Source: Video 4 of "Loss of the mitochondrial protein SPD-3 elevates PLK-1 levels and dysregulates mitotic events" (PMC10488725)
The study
The authors characterise mitosis in early embryos carrying spd-3(oj35), a temperature-sensitive mutation in a mitochondria-localised protein, using live imaging and RNAi.

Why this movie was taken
To test the role of the spindle assembly checkpoint, the checkpoint proteins Mad2 (MDF-2) or Mad3 (SAN-1) were depleted by feeding RNAi. Six panels of one-cell embryos: top row wild type, bottom row spd-3(oj35); left no RNAi, middle mdf-2(RNAi), right san-1(RNAi). GFP::β-tubulin (green) marks microtubules; mCherry::γ-tubulin (red) marks centrosomes, where overlap with green looks yellow; mCherry::histone H2B (red) marks chromosomes. Maximum projections of 17 confocal planes 1 µm apart, one every 15 s. Each panel has its own clock, apparently min:s, starting at 00:00; the panels need not run equally long. Scale bars 10 µm.

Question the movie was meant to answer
Does depleting Mad2 or Mad3 change mitotic timing, chromosome arrangement or spindle orientation in wild-type and spd-3(oj35) embryos?

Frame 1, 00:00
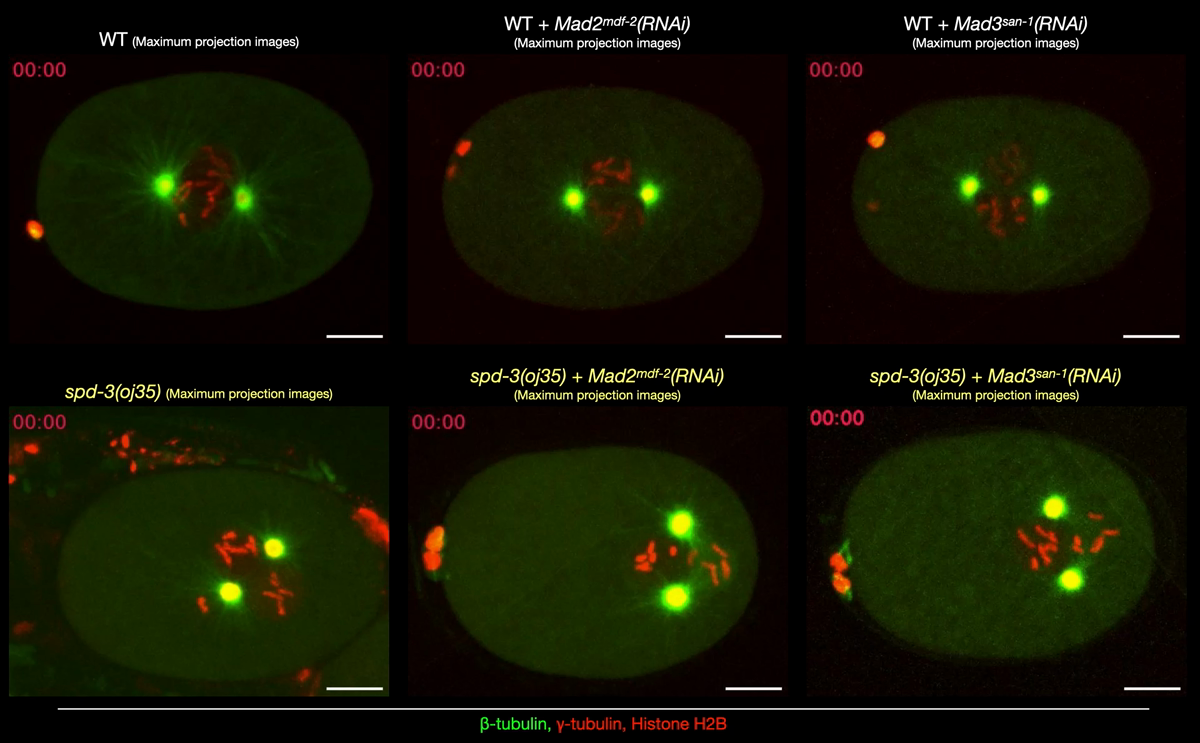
Each panel follows a one-cell *C. elegans* embryo entering its first mitosis, when sperm and egg pronuclei meet and their chromosomes must join one spindle. Normally, dynein pulling on astral microtubules helps centre the pronuclei and rotate the centrosome pair onto the anterior-posterior axis. Chromosomes then attach through their kinetochores and align. Unattached kinetochores use Mad2 and Mad3 to restrain APC/C-Cdc20 and delay anaphase, so depleting either asks whether any mitotic delay in *spd-3(oj35)* depends on the checkpoint, and whether its chromosome and orientation defects do too.

All six embryos are in late prophase or entering prometaphase: H2B marks condensed, separate chromosomes, still in two parental groups in most panels, and no spindle has formed between the γ-tubulin-marked centrosomes. Tubulin is clearly excluded from the nuclear region of untreated wild type, suggesting largely intact envelopes; with either RNAi the exclusion is barely detectable. In *spd-3* alone, soluble H2B still fills the space around the posterior chromosomes. With *mdf-2(RNAi)* in the mutant, microtubules already surround the posterior set but not the anterior one, so the two pronuclei are perhaps opening out of step.

The mutants already differ. Wild-type centrosomes lie along the long axis near the cell centre, with or without RNAi, whereas mutant pairs are oblique or nearly transverse. In both RNAi-treated mutants the pronuclei also sit far from the polar bodies, toward the presumed posterior. Centration and rotation have thus probably failed before the checkpoint matters, perhaps because impaired mitochondria limit dynein-driven movement, which this movie cannot test.

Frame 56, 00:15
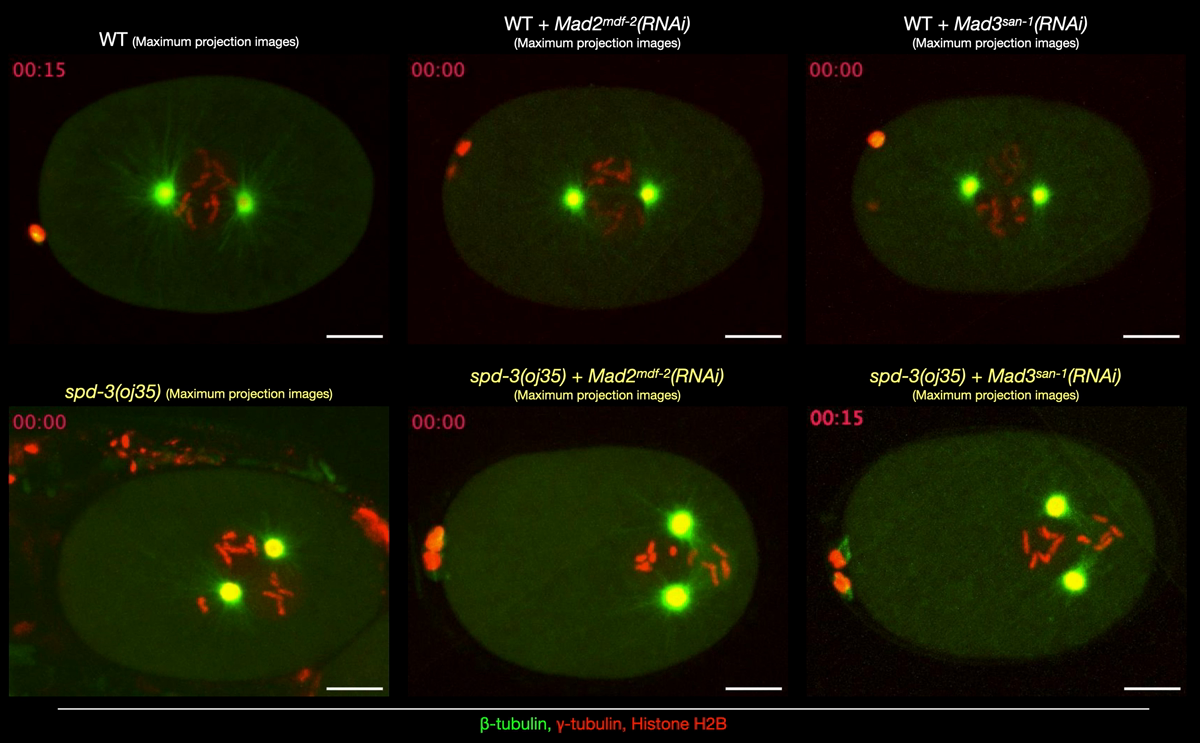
Two embryos have advanced by one 15 s time point, and both are still preparing for spindle assembly. The other four clocks remain at 00:00, so their unchanged chromosomes say nothing about delay or arrest.

In wild type, the condensed chromosomes shift within a region that still largely excludes tubulin, so the nuclear envelopes probably continue to keep most microtubules from the kinetochores. The centrosomes hold their places on either side, close to the long axis, while their asters extend into the cytoplasm.

In *spd-3(oj35)* with *san-1(RNAi)*, the chromosomes rearrange into two more clearly separated clusters, probably the two parental sets, flanking the line between the centrosomes. Those centrosomes barely move and stay nearly transverse near the presumed posterior, so Mad3 depletion has not restored orientation so far. No metaphase plate or anaphase has appeared in either embryo, so checkpoint timing cannot yet be judged.

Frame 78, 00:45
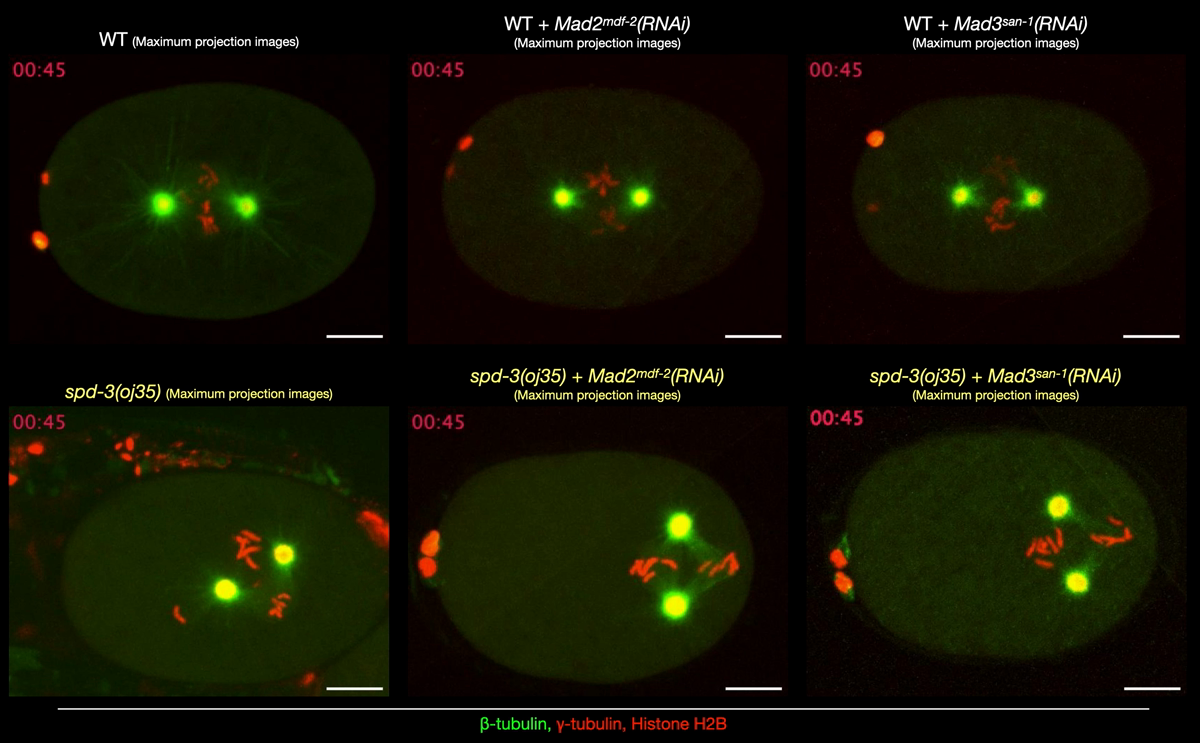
All six embryos are now in prometaphase, as centrosomal microtubules reach the chromosomes and begin gathering them toward a metaphase plate. In untreated wild type, tubulin flows into the nuclear region it was excluded from at 00:15 and exceeds its cytoplasmic level by 00:45, so the envelopes have probably become permeable around 00:30; the scattered chromosomes draw into a narrow band midway between the centrosomes. In both RNAi-treated wild types tubulin rises around the chromosomes at nearly the same clock time, so the three start within about 15 s of one another by this measure, although their parental sets remain separate for longer.

In the mutants, opposing pulls on kinetochores probably draw each set toward the equator, since the sets become narrower along the spindle. They do not bring the sets together: with either RNAi the posterior set drifts about 1.5 µm farther from the centrosome axis. Microtubules from both centrosomes converge on the posterior set with *mdf-2(RNAi)*, so capture is probably not the missing step there. In *spd-3* alone, one H2B-marked body moves farther from the rest, while the centrosome axis turns roughly 10-15° toward the long axis. Both RNAi-treated mutants stay nearly transverse. No embryo has entered anaphase, so timing remains open.

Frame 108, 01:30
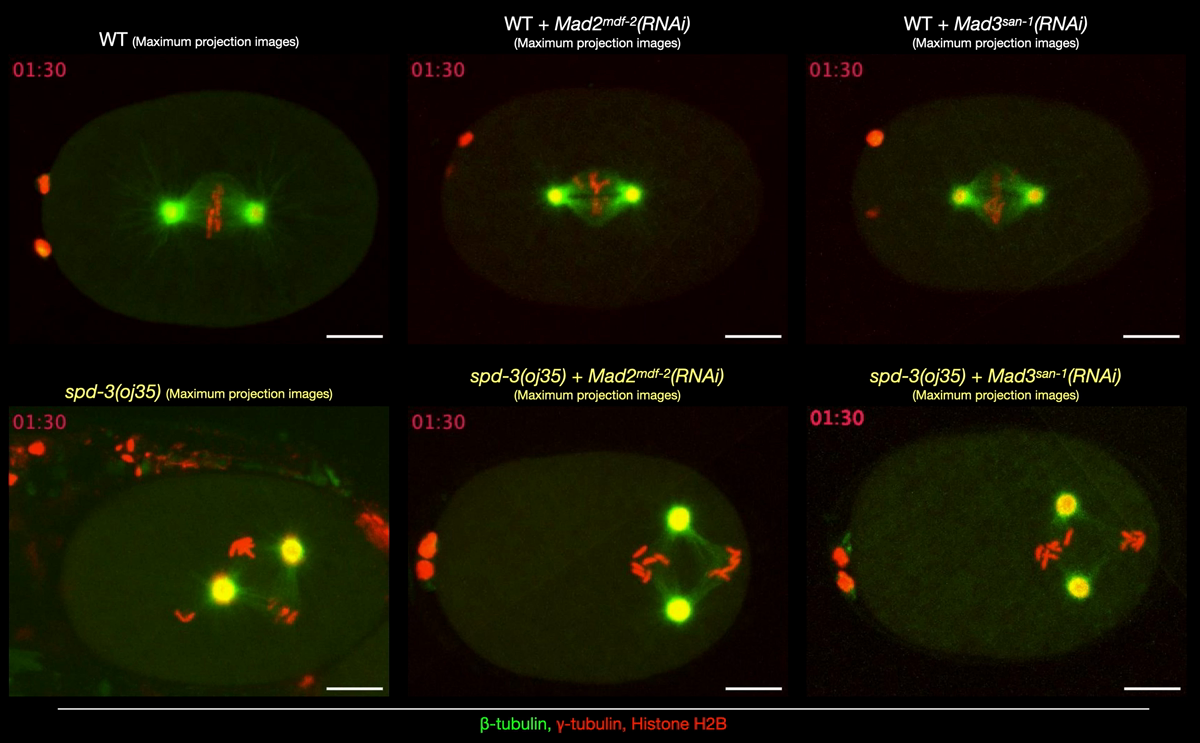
The wild-type embryos convert their two asters into one bipolar spindle, while the *spd-3(oj35)* asters have not yet brought the chromosome sets together. In wild type, tubulin now concentrates in the former nuclear region, and kinetochore forces gather the chromosomes into a tight metaphase plate by 01:30. Both RNAi-treated wild types also build spindles and bring their chromosomes inward, though alignment looks less complete in both, so checkpoint loss has not prevented congression. A thin tubulin-poor line runs from pole to pole between their two parental halves, clearest with *mdf-2(RNAi)*. It is probably membrane still separating the pronuclei; in other work such membranes persist between the parental chromosomes until shortly before anaphase (PMC8956289).

In all three mutants, microtubules run from each centrosome to the separated sets, outlining an open loop or diamond with few microtubules in its centre. Each set is probably engaged by both poles but held off the axis, perhaps because the pronuclei met poorly or because membrane still encloses each set. With *san-1(RNAi)*, the posterior set compacts while moving about 3 µm farther from the axis. In *spd-3* alone, the stray chromosome remains isolated and the axis stops turning, although the centrosomes move about 2 µm apart. Mad2 or Mad3 depletion has not restored arrangement or orientation so far. No embryo has entered anaphase.

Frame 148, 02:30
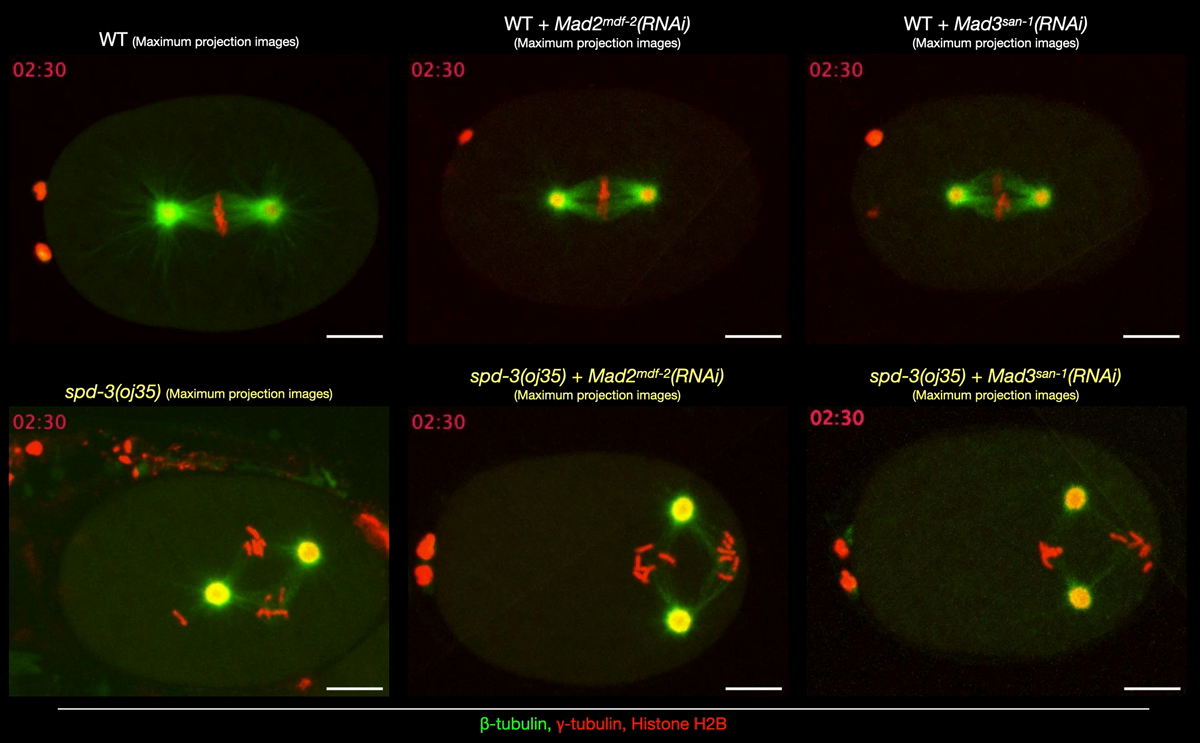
The wild-type spindles mature to metaphase, while the *spd-3(oj35)* poles separate without bringing the chromosomes between them. In wild type, the plate stays tight as the spindle lengthens from about 15 to 18 µm, mostly by movement of the posterior centrosome; in other work, stronger posterior cortical dynein pulling drives this displacement. With *mdf-2(RNAi)*, late-aligning chromosomes join a compact plate, and with *san-1(RNAi)* they nearly do, so neither depletion has forced anaphase before congression in wild type.

In all three mutants the centrosomes also move roughly 3 µm apart, so forces that separate the poles still act. With so few microtubules linking them, the poles are probably pulled by their asters. Kinetochore forces still reshape the chromosome sets: in both RNAi-treated mutants the posterior set spreads along the outer microtubules, to about 6-8 µm, and with *san-1(RNAi)* this reverses its earlier compaction, yet both sets stay off-axis. The *spd-3* axis turns about 7°, and both RNAi-treated mutants remain transverse. No embryo is in anaphase. Tubulin entered all three wild-type nuclei at similar clock times, so the untreated embryo, which aligned first, also seems to progress faster after envelope opening; with one embryo each, that may be ordinary variation.

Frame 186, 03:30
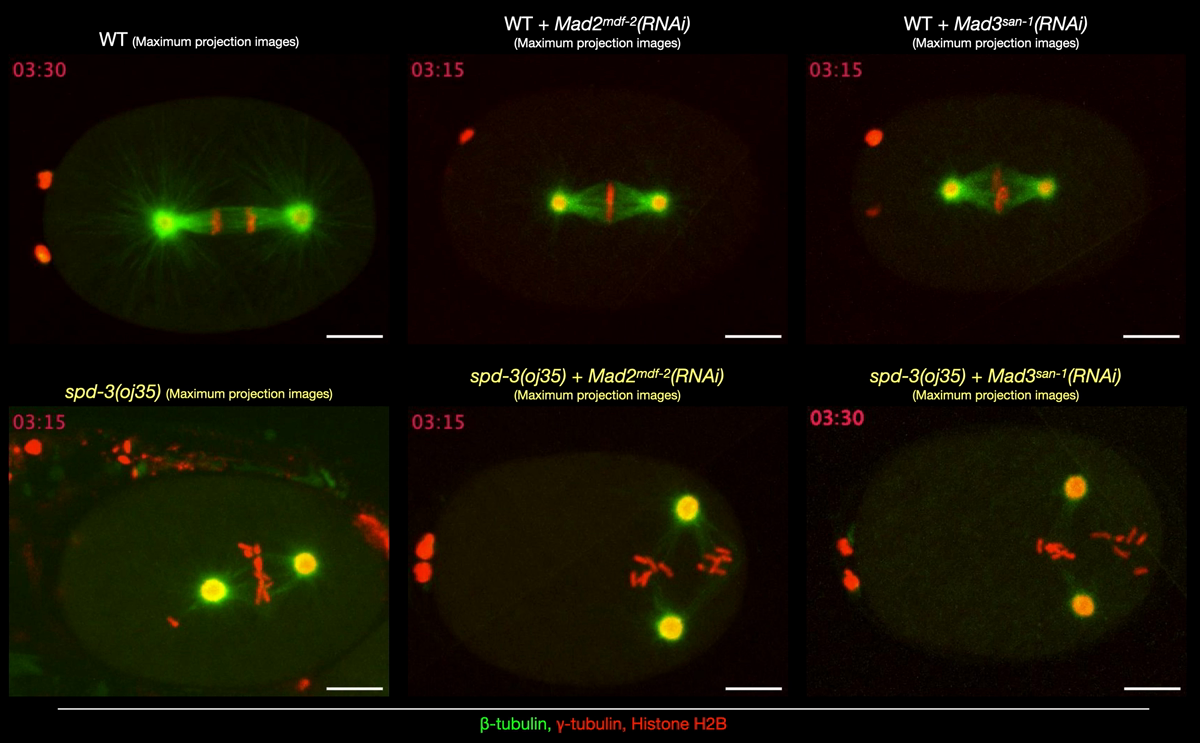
Wild type now enters anaphase: cohesin cleavage probably releases the sister chromatids, since the plate splits by 03:15 and the two sets are about 6 µm apart at 03:30. The poles spread from about 18 to 23 µm, and the posterior pole swings sideways and back, as expected when cortical dynein pulls on astral microtubules. Both RNAi-treated wild types remain in metaphase, with incomplete alignment after *san-1(RNAi)*. As their nuclei admitted tubulin at about the same clock time, losing Mad2 or Mad3 has at least not hurried them.

In *spd-3* alone, the two main chromosome sets move inward and join a ragged plate between the poles by 03:15, so its sparse spindle can still congress most chromosomes. One stray chromosome stays beyond the anterior centrosome, where its kinetochores could sustain a checkpoint signal. The axis turns roughly another 7° toward the long axis.

Both RNAi-treated mutants stay transverse as their poles separate by another 2-3 µm. With *mdf-2(RNAi)*, the posterior set draws back toward the equator and about 2 µm toward the axis, but the sets stay about 12 µm apart between centres. With *san-1(RNAi)*, the posterior chromosomes instead scatter as single bodies over 8-10 µm along the spindle. Neither shows clear anaphase.

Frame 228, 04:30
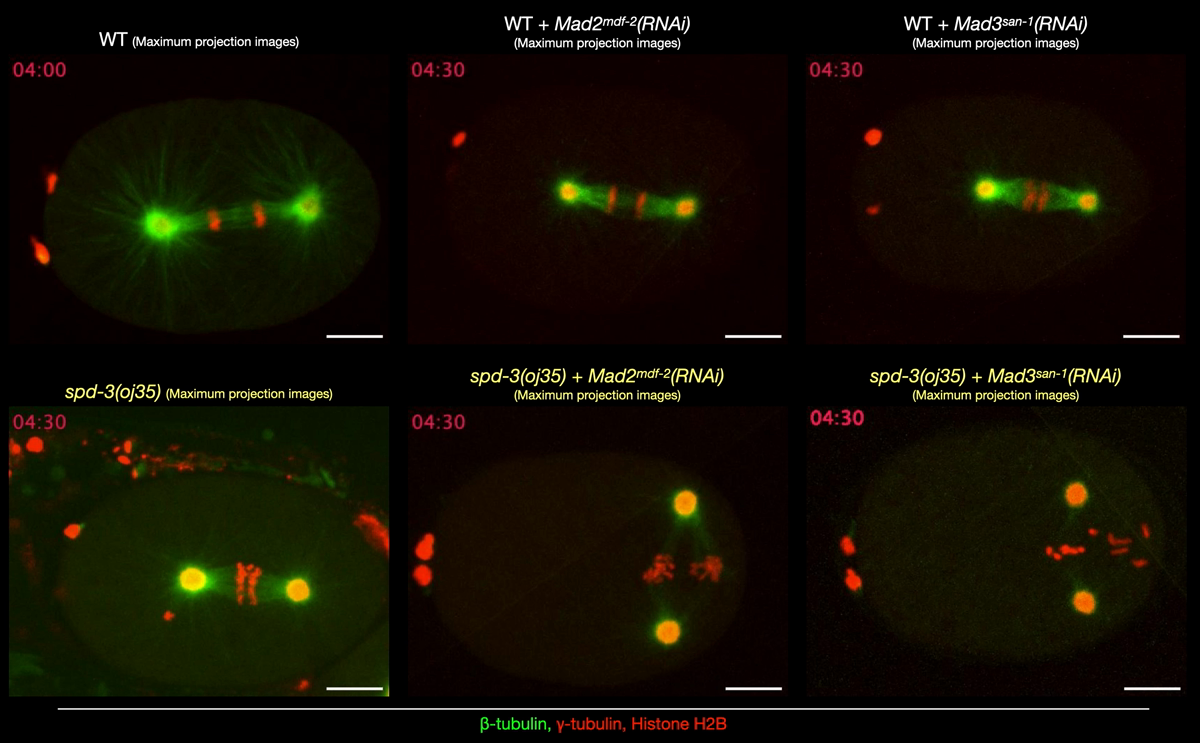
Three more embryos clearly enter anaphase and a fourth probably does, as APC/C-Cdc20 presumably triggers separase to cut cohesin. With *mdf-2(RNAi)* in wild type the plate splits at 04:00 and the sets are about 5 µm apart by 04:30; with *san-1(RNAi)* it first splits at 04:30, after the spindle shifts toward the posterior. Wild type stops at 04:00 with its sets about 8 µm apart, so its unchanged spindle afterwards is no arrest.

*spd-3* alone tightens its ragged plate, turns its axis roughly 20° to near the long axis, and splits it at 04:30, with a small H2B body left between the sister sets. The stray chromosome stays beyond the anterior centrosome, so any checkpoint signal from it did not prevent anaphase; this embryo largely recovers alignment and orientation without RNAi.

Both RNAi-treated mutants remain transverse. With *mdf-2(RNAi)*, the rod-like chromosomes of each set resolve into many smaller, paired bodies between 04:15 and 04:30, probably separating chromatids, while the two sets are still about 9 µm apart. That is what anaphase without a working checkpoint should look like: it starts before the sets share a plate, though barely earlier than in the untreated mutant. With *san-1(RNAi)*, the poles draw closer by nearly 2 µm and the posterior chromosomes stay scattered, without clear anaphase.

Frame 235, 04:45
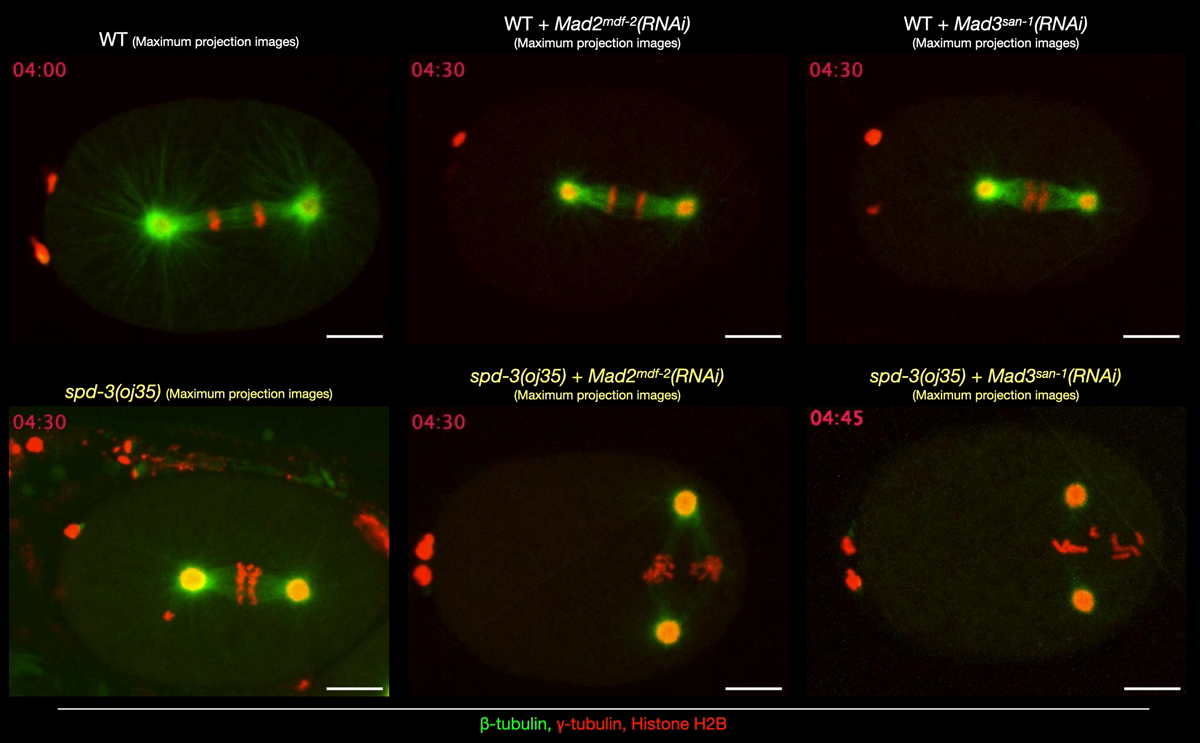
The *spd-3(oj35)*; *san-1(RNAi)* embryo is still drawing its chromosomes together rather than separating sisters toward the poles. Over 15 s its scattered posterior chromosomes close up from a spread of about 7 µm to about 4 µm along the spindle, and the outermost one moves inward by roughly 1 µm. The anterior set stays a compact row near the equator, and a small H2B-marked body still lies between the two sets. Changing microtubule attachments probably let kinetochores pull the outlying chromosomes in, although drifting within a sparse spindle could look similar.

The centrosomes stay about 18-19 µm apart and nearly transverse, so gathering chromosomes does not require the axis to turn. Mad3 depletion has therefore restored neither orientation nor a single plate so far. Without clear anaphase it also gives no evidence of faster mitosis, though RNAi may be incomplete.

The other five panels show no new time point here, so their unchanged spindles say nothing about arrest.

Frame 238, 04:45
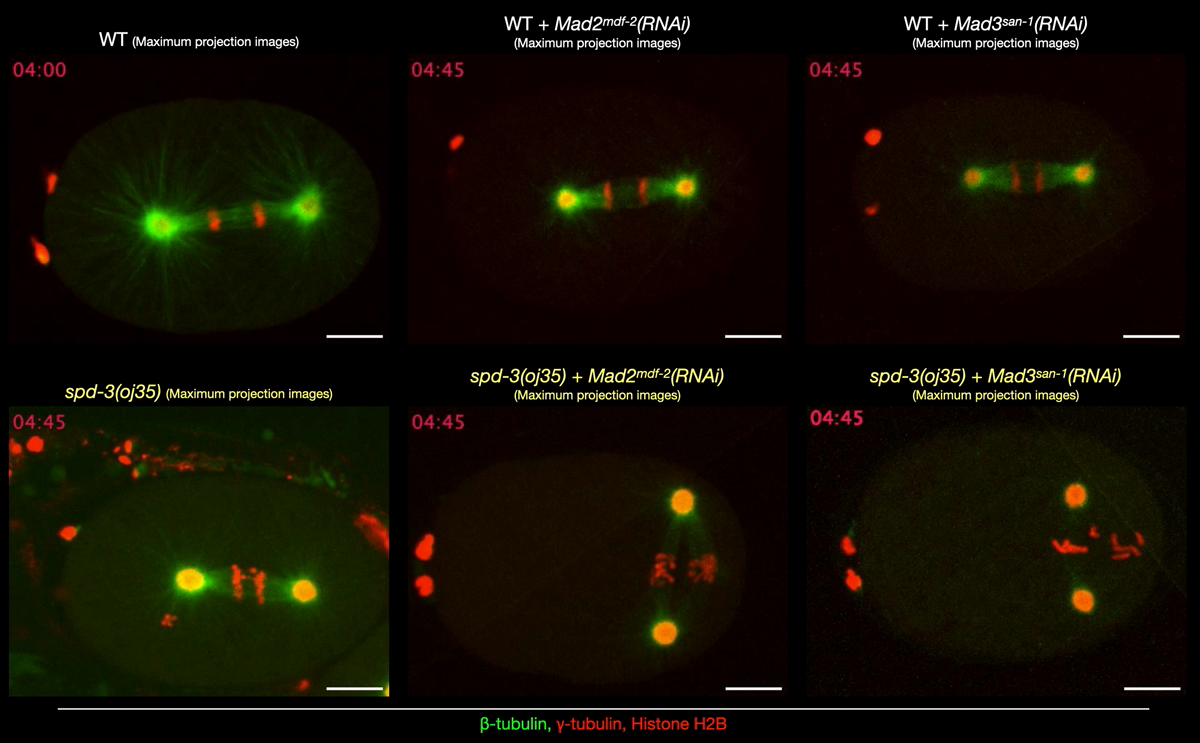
Sister chromatids move apart in three embryos, so separase has probably cut their cohesin.

In wild type, the sets spread from about 5 to 6.5 µm with *mdf-2(RNAi)* and from 2 to 4 µm with *san-1(RNAi)*. Both spindles tilt by roughly 10°, as in normal anaphase rocking, probably driven by cortical dynein pulling on astral microtubules.

*spd-3* alone separates its ragged sets to about 4 µm as its poles spread by about 1.5 µm, keeping its near-longitudinal axis. A strand of H2B-marked chromatin now bridges the two sets and a small body lags beside it, so some chromatids were probably tangled or attached to both poles when anaphase began. Its stray H2B body opens into several smaller bodies without joining the spindle, suggesting that cohesin is cleaved cell-wide, even on chromosomes the spindle is not pulling apart.

With *mdf-2(RNAi)*, the mutant's two sets remain side by side, about 7 µm apart between centres, as many small bodies on a transverse spindle. Sister release without effective poleward segregation fits this best: each set sits on its own microtubule bundle and neither has separated into two clean halves. The *san-1(RNAi)* mutant's clock has not advanced, so it adds nothing.

